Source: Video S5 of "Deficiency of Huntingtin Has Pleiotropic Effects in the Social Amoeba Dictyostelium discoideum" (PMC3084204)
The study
The authors disrupt hd, the Dictyostelium gene related to the human Huntington's disease gene, and compare the null cells (hd−) with the parental AX3 strain in growth, response to osmotic conditions, and development after starvation. Starved Dictyostelium cells normally signal to each other with cAMP and gather into multicellular groups.

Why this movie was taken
It is one of a set filming early development under a layer of starvation buffer. Here hd− cells are under KK2, a low ionic strength, nutrient-free phosphate buffer, with 1 mM CaCl2 added. Other movies show wild-type cells, hd− cells without added calcium, and hd− cells with calcium plus the chelator EGTA. Single brightfield panel, no fluorescent marker. The caption gives one image every 15 s over 6 h, the movie representing the time between 5 and 6 h; 181 frames at 15 s would cover only about 45 min, so the exact start and end are unsure. No clock or scale bar; the cell density of this movie is not stated.

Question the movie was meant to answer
How do starved hd− cells behave and arrange themselves over time when calcium is added to the buffer?

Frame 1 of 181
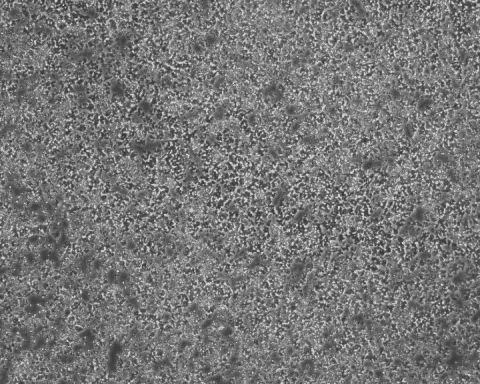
The hd− amoebae still form a near-continuous lawn of separate cells that have not gathered into streams or mounds. Each small bright-and-dark grain is probably one cell or a few touching cells, seen by refraction alone.

In wild-type Dictyostelium, starvation switches on the cAMP relay genes over several hours. A cell that senses cAMP through its cAR1 receptor makes and secretes more through adenylyl cyclase A, then adapts while phosphodiesterase clears the signal, so waves cross the lawn. Cells crawl up each passing wave, then join head to tail into streams held by adhesion proteins, some of them calcium-dependent. The movie asks whether hd− cells, lacking huntingtin, can do this when 1 mM calcium is added to a low-salt buffer. Calcium could act through adhesion, motility, signalling or membrane and osmotic stability, and this movie alone cannot separate these.

The lawn is not quite uniform: coarser, high-contrast patches sit among smoother ones. These could be groups of cells in different shapes, as when a cAMP wave makes some elongate and others round up, but uneven density or focus would look similar. The small dark spots carry weaker cell grain than the lawn around them, so they are more probably thin or cell-poor places than clumps. Only motion will show whether the cells are signalling.

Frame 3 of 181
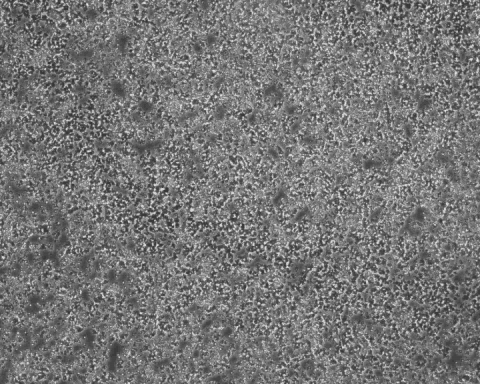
The starved hd− cells are probably already relaying cAMP across the lawn. The coarse, high-contrast band seen in frame 1 has shifted progressively, frame by frame, toward the lower left, while the blurred spots and some recognisable bright cells stay almost in place. A change in cell state is therefore travelling, not the cells themselves, which argues against my earlier alternatives of uneven density or focus.

The likely mechanism is that cAMP binding to cAR1 briefly alters the actin cytoskeleton, so cells at one phase of the wave change shape together and refract light differently, then return to their former shape as they adapt and phosphodiesterase clears the signal. cAMP itself is not imaged, and individual shapes are not resolved well enough to say which phase is coarse.

The upper right corner also coarsens, possibly another wave entering. No streams or mounds have formed. Lacking huntingtin thus does not seem to prevent coordinated signalling with calcium present, though whether calcium is needed requires the comparison movies.

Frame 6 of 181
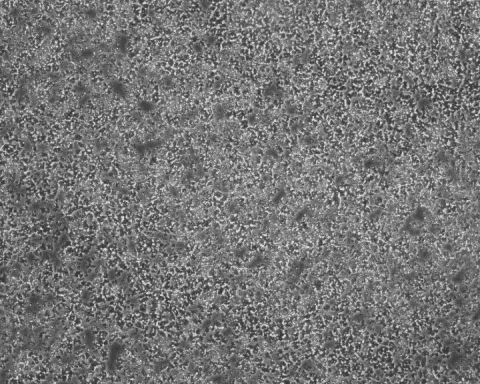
The hd− cells are now carrying two successive waves of shape change, so the relay is repeating. The first band of coarse, high-contrast cells has moved on toward the lower left and bottom, and the cells it left in the centre look smoother again. The coarsening I called a possible second wave has advanced inward from the upper right as its own broad band.

Smoothing behind a front is what excitable relay predicts: cells respond, then relax as cAR1 signalling adapts and extracellular cAMP is degraded, ready to fire again. The smoother zone between bands is probably recovering. Both fronts come from the same general direction, so they may share a pacemaker or spiral centre outside the field. A passive spreading chemical would be unlikely to give this repeated, recovering pattern.

The cells are also already stepping back toward that source, as chemotaxis up each wave predicts. From frame 1 to frame 6 the lawn's grain shifts that way by only a small fraction of a grain's width, too little to see by eye, but it does so wherever it can be measured across most of the field. No streams or mounds have formed.

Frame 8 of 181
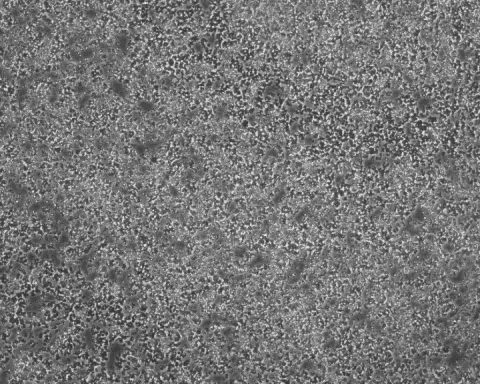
The second relay wave is crossing the hd− lawn, while the first is leaving at the lower left. The newer band of coarse cells has moved well inward and now runs obliquely from the top edge to the right side. Cells behind it toward the upper right are smoothing again, and the centre and lower middle remain smooth between the two bands. This second relaxation supports my earlier reading that cells respond, adapt and recover, rather than switching once.

The front bows forward, travelling leftward at the upper left and straight downward along the right side, as expected if it spreads from a source just beyond the upper right. The gap between bands and the front's advance put the cycle at about 11 frames, just under 3 min at 15 s per frame. In wild type the wave period falls from about 8 min early to 2–3 min late in aggregation (PMC6478855), so these calcium-supplemented cells probably already run a fast, mature relay; the next wave's arrival will test this.

The lawn still shows no streams or mounds, because each wave so far moves the cells only a small part of a cell width toward the source.

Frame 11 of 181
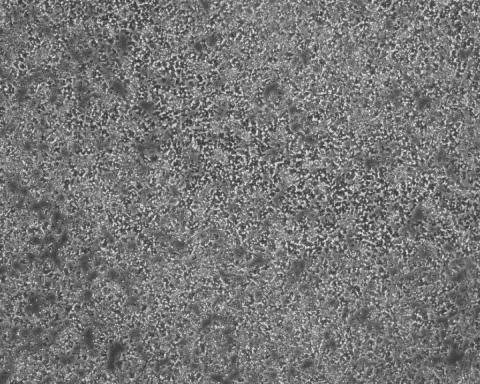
The hd− cells keep relaying the second wave, while those the first wave excited have now relaxed. The coarse band has travelled into the middle of the lawn and runs obliquely from the upper left to the right side. Behind it, at the upper right, cells are smooth again, and the lower-left cells that were coarse at frame 8 have softened within these few frames.

Each patch of cells stays coarse for about four frames, or a minute at 15 s per frame, roughly a third of the cycle. A response this brief fits cytoskeletal remodelling that ends as cells adapt to cAMP, and is too fast for new gene expression. In the ten frames since the start, about one wave cycle, the lawn has moved toward the inferred source by about a quarter of a grain's width. That is one small chemotactic step per wave, opposite to the wave's own travel, so the cells are reading the front's direction as well as changing shape.

The cells ahead, in the lower field, are smooth and presumably excitable again. No streams or mounds are visible.

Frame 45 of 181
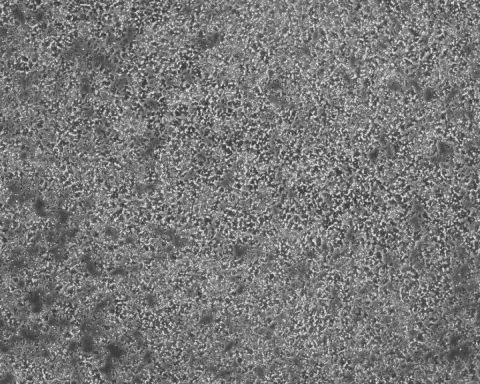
The hd− cells have kept one steady rhythm through three more cycles, and each wave moves them a small step toward its source. A coarse band has again swept from the upper right toward the lower left, leaving smoother, relaxed cells, and its successor is now in the middle of the lawn, close to where the frame 11 wave was.

Waves return every 11–12 frames, just under 3 min at 15 s per frame, or somewhat longer if the interval is longer. These cells therefore adapt, clear cAMP and regain excitability quickly. The unchanged direction suggests a stable pacemaker or spiral centre outside the field.

The cells step fastest while they are in the coarse phase of a wave and slow to about a quarter of that speed between waves. The coarse band is thus probably the moving phase; in wild type, light-scattering waves also reflect synchronised steps on the rising cAMP signal (PMC6478855). Since frame 1 the steps add up to about one cell width. Most of the lawn advances together, so no gaps, streams or mounds are obvious.

The extreme lower left behaves differently: waves reach its bottom edge from below, and cells there creep downward, away from the rest. Another signalling source probably controls that corner, with a territory boundary between.

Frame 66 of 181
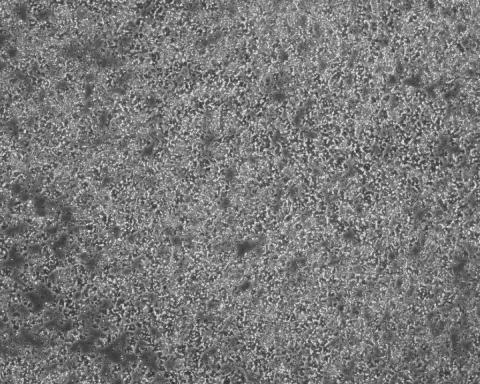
The hd− lawn keeps the same relay rhythm through two more cycles, and its cell-poor places are beginning to widen as the cells creep. The latest wave cleared the right side over roughly four to six frames, leaving smooth, relaxed cells, and the next then entered from the upper right. The period is still about 11–12 frames (just under 3 min at 15 s), so cells are recovering excitability as quickly as before and the source has probably not changed.

The dark patches have changed more than the waves. Those at the lower left are broader and partly joined, a short chain lies toward the upper right, and a patch just below the centre is denser. These persist through a whole wave, so they are not a passing shape change, and cell grain is weaker inside them than around them, so they are probably thinning places rather than piles of cells.

The cells still step toward the source at each wave, slightly faster than at the start. At the lower left, cells on one side move up and right while those in the corner move down, so the lawn is being pulled apart there, which would explain why gaps widen first in that place. Individual cells cannot be followed, and no clear streams or mounds are present.

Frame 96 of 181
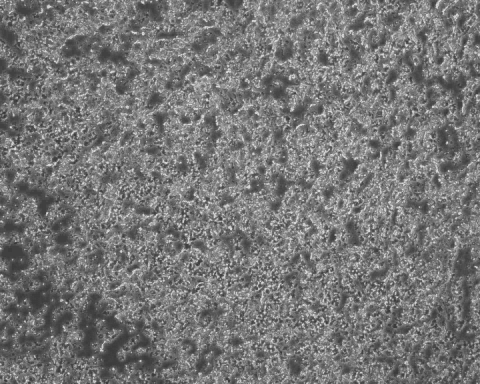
The hd− lawn is now coming apart into a patchy texture, the start of gathering, while relay continues. A coarse band still crosses from the upper right toward the lower left, relaxing behind, so pulsing has not stopped as the cells rearrange. The band's contrast has fallen to less than half of its early value, yet the cells' steps toward the source are as strong as before, so it is the optical change that is fading, not the response.

The dark patches have widened and deepened, and outlast individual waves. They are gaps: several are angular or branching, lobes of the lawn bulge into them, and a few bright dots inside could be stray cells. Cells are probably opening them as they step toward the source and adhere to neighbours. By now the lawn has advanced about two cell widths.

Short ridges and gaps run roughly crosswise at the upper left, obliquely in the centre and lengthwise at the right. The waves travel along these same lines and the cells move along them in the opposite direction, so chemotactic steps up each wave, plus cell–cell adhesion, probably produce the alignment, making these stream precursors. Losing huntingtin thus does not block early rearrangement here, but there are no mature streams or mounds.

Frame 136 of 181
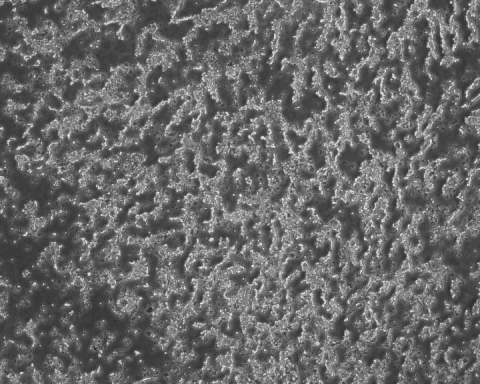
The hd− cells have now clearly begun to aggregate: the lawn has broken into a network of short, branching ridges, probably early streams. Bright-edged gaps have opened almost everywhere, and scattered cells inside them confirm that the dark patches are cell-poor ground. The opening speeds up: more bare ground appears in the second half of this interval than in the first.

Relay has not stopped, although the broad bands of cell-shape change are no longer visible. The cells still surge toward the source in pulses that pass outward through the broken lawn about every 11 frames. Signalling therefore probably continues and only its optical mark is lost, perhaps because cells stay elongated or packed between waves.

Ridges run lengthwise at the upper right and slant up toward the right on the left side, along the direction of cell movement, so chemotactic steps bias them. Adhesion would hold the cells together; in wild type, cadherin DdCAD-1 needs calcium, whereas csA does not (PMC3316131). Contraction by adhesion alone would leave less alignment.

The lower left is the sparsest, with small isolated groups. Cells there leave in two directions, most up and right but those at the corner downward, so it is probably a boundary between aggregation territories, emptied from both sides. No mounds have formed.

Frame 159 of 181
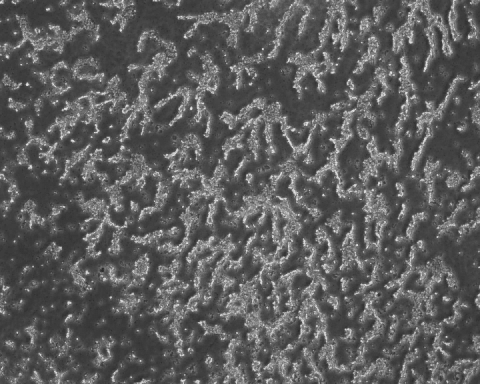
The hd− cells have moved from a perforated lawn to true streaming: the early ridges of frame 136 have drawn into longer, narrower, branching streams separated by wide ground with few stray cells. Bare ground spreads at a nearly steady rate through the interval.

Probably each cell now follows cAMP relayed by the neighbour in front and adheres to it, so the stream becomes its own guidance path and draws in nearby cells. Cells still move toward the source in outward-passing pulses about every 11 frames, weaker than before, which fits relay continuing inside the streams. Adhesion alone would favour compact clumps.

Streams at the upper right run lengthwise with free lower ends, and two fans of branches in the centre converge upward. The cell texture within them drifts toward the inferred source, though individual cells are not tracked; the fans may also be local gathering points. The lower middle still holds broad patches and the lower left small isolated groups. The lower left is being emptied both toward the source and toward the bottom edge, so its sparseness fits a territory boundary, while the lower middle may simply lag because it is denser or farther from the source.

Lacking huntingtin does not prevent streaming here. No mounds are visible.

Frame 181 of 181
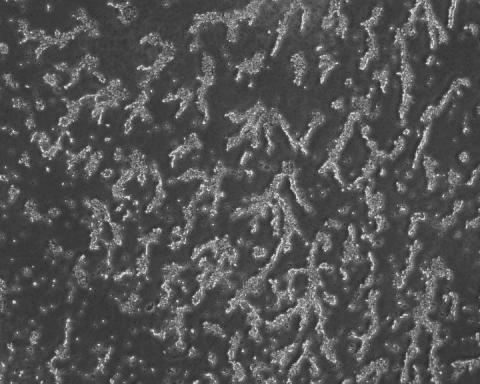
The hd− cells have carried streaming into the lower middle of the field, so the broad patches there at frame 159 were late rather than unable to stream. This reorganisation continues at a nearly even pace to the end, with streams thinning and bare ground spreading throughout. Movement toward the source is slowing, to rather more than half of its fastest rate, and its wave-like pulses are weak though still detectable.

The cells now form tree-like streams whose branches join upward. One long oblique stream feeds the lower of the two central fans, and another tree lies below it. Probably, merged streams relay stronger cAMP signals and recruit neighbouring branches, while adhesion zips cells side by side. The fan tips stay nearly fixed while their branches draw in, which favours local gathering points, although the shared orientation still fits guidance from the distant source.

Shorter pieces and small rounded groups remain isolated, especially toward the upper middle and left, perhaps because streams broke or local cell supply ran out. No mound has formed by the end. With calcium added, hd− cells can signal, move directionally and stream; hd− cells filmed without calcium, or with calcium plus EGTA, show neither waves nor directed movement, so free calcium is probably what makes the difference.

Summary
Starved hd− amoebae behave as an excitable lawn that moves and adheres. Probably each cell senses cAMP, relays it, adapts and recovers while phosphodiesterase clears the signal; cAMP itself is not imaged. Bands of cell-shape change spread from a source just beyond the upper right every 11–12 frames, just under 3 min at 15 s per frame. From the first frames, cells step toward that source as each wave passes, by about a quarter of a cell width per wave, opposite to the wave's travel. The steps are fastest in the coarse phase of the wave. By frame 45 (11 min) they add up to about one cell width, and by frame 96 (24 min) to about two, when gaps are opening along the lines of movement. By frame 136 (34 min) the cells form a branching network, and by frame 159 (40 min) separate streams, which keep thinning at a nearly even pace until frame 181 (45 min). The visible bands fade by about frame 105, but pulses of movement continue outward at about the same rhythm, weakening toward the end. At the lower left, waves and cell movement reverse, so that sparse zone is probably a boundary between aggregation territories. No mound formed. If the movie spans a full hour, all times lengthen by a third.

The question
With calcium added, hd− cells signal in coordinated, repeating waves, move toward the source, pull the lawn apart (frame 96), form ridges (frame 136) and arrange themselves into branching streams (frames 159–181). The comparison movies place this. Wild-type cells show the same order: waves about every 13 frames, steps toward the source, fading bands, then longer and more continuous streams. hd− cells without calcium, or with calcium plus EGTA, show no waves and no directed movement by the same measurements, and their lawns are only slowly rearranged. Free calcium therefore probably restores relay, chemotaxis and streaming together in hd− cells. The movies do not show how. A review from the same field reports that hd− cells round up in low-salt phosphate buffer and need added calcium or magnesium for the calcium transients that may reinforce cAMP relay (PMC3352040). Adhesion, osmotic stability and differences in cell density remain possible contributors.

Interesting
1. Directed movement began with the earliest waves, long before gathering was obvious, because small steps in a dense lawn leave no gaps until they add up. I am confident of this order. Whether huntingtin loss reduces step size is open: wild-type steps look somewhat larger, but only if magnification matches. Track sparsely labelled hd− and AX3 cells with a cAMP FRET reporter, alone and mixed.

2. Many hd− streams end as short, unconnected pieces or rounded groups, with fans converging at nearly fixed tips. Local centres may compete with the distant source, or streams may break through weak adhesion or short cell supply. The fragmentation is clear; the explanation is uncertain. Film a wider field for longer, vary density, and measure DdCAD-1, csA and cell–cell adhesion.

3. The visible bands vanished as the lawn broke up, yet pulsed movement continued at the same rhythm, as it also did in wild type. Relay therefore probably persists inside streams while the shape change is masked or reduced. A cAMP reporter in streaming cells would test this.

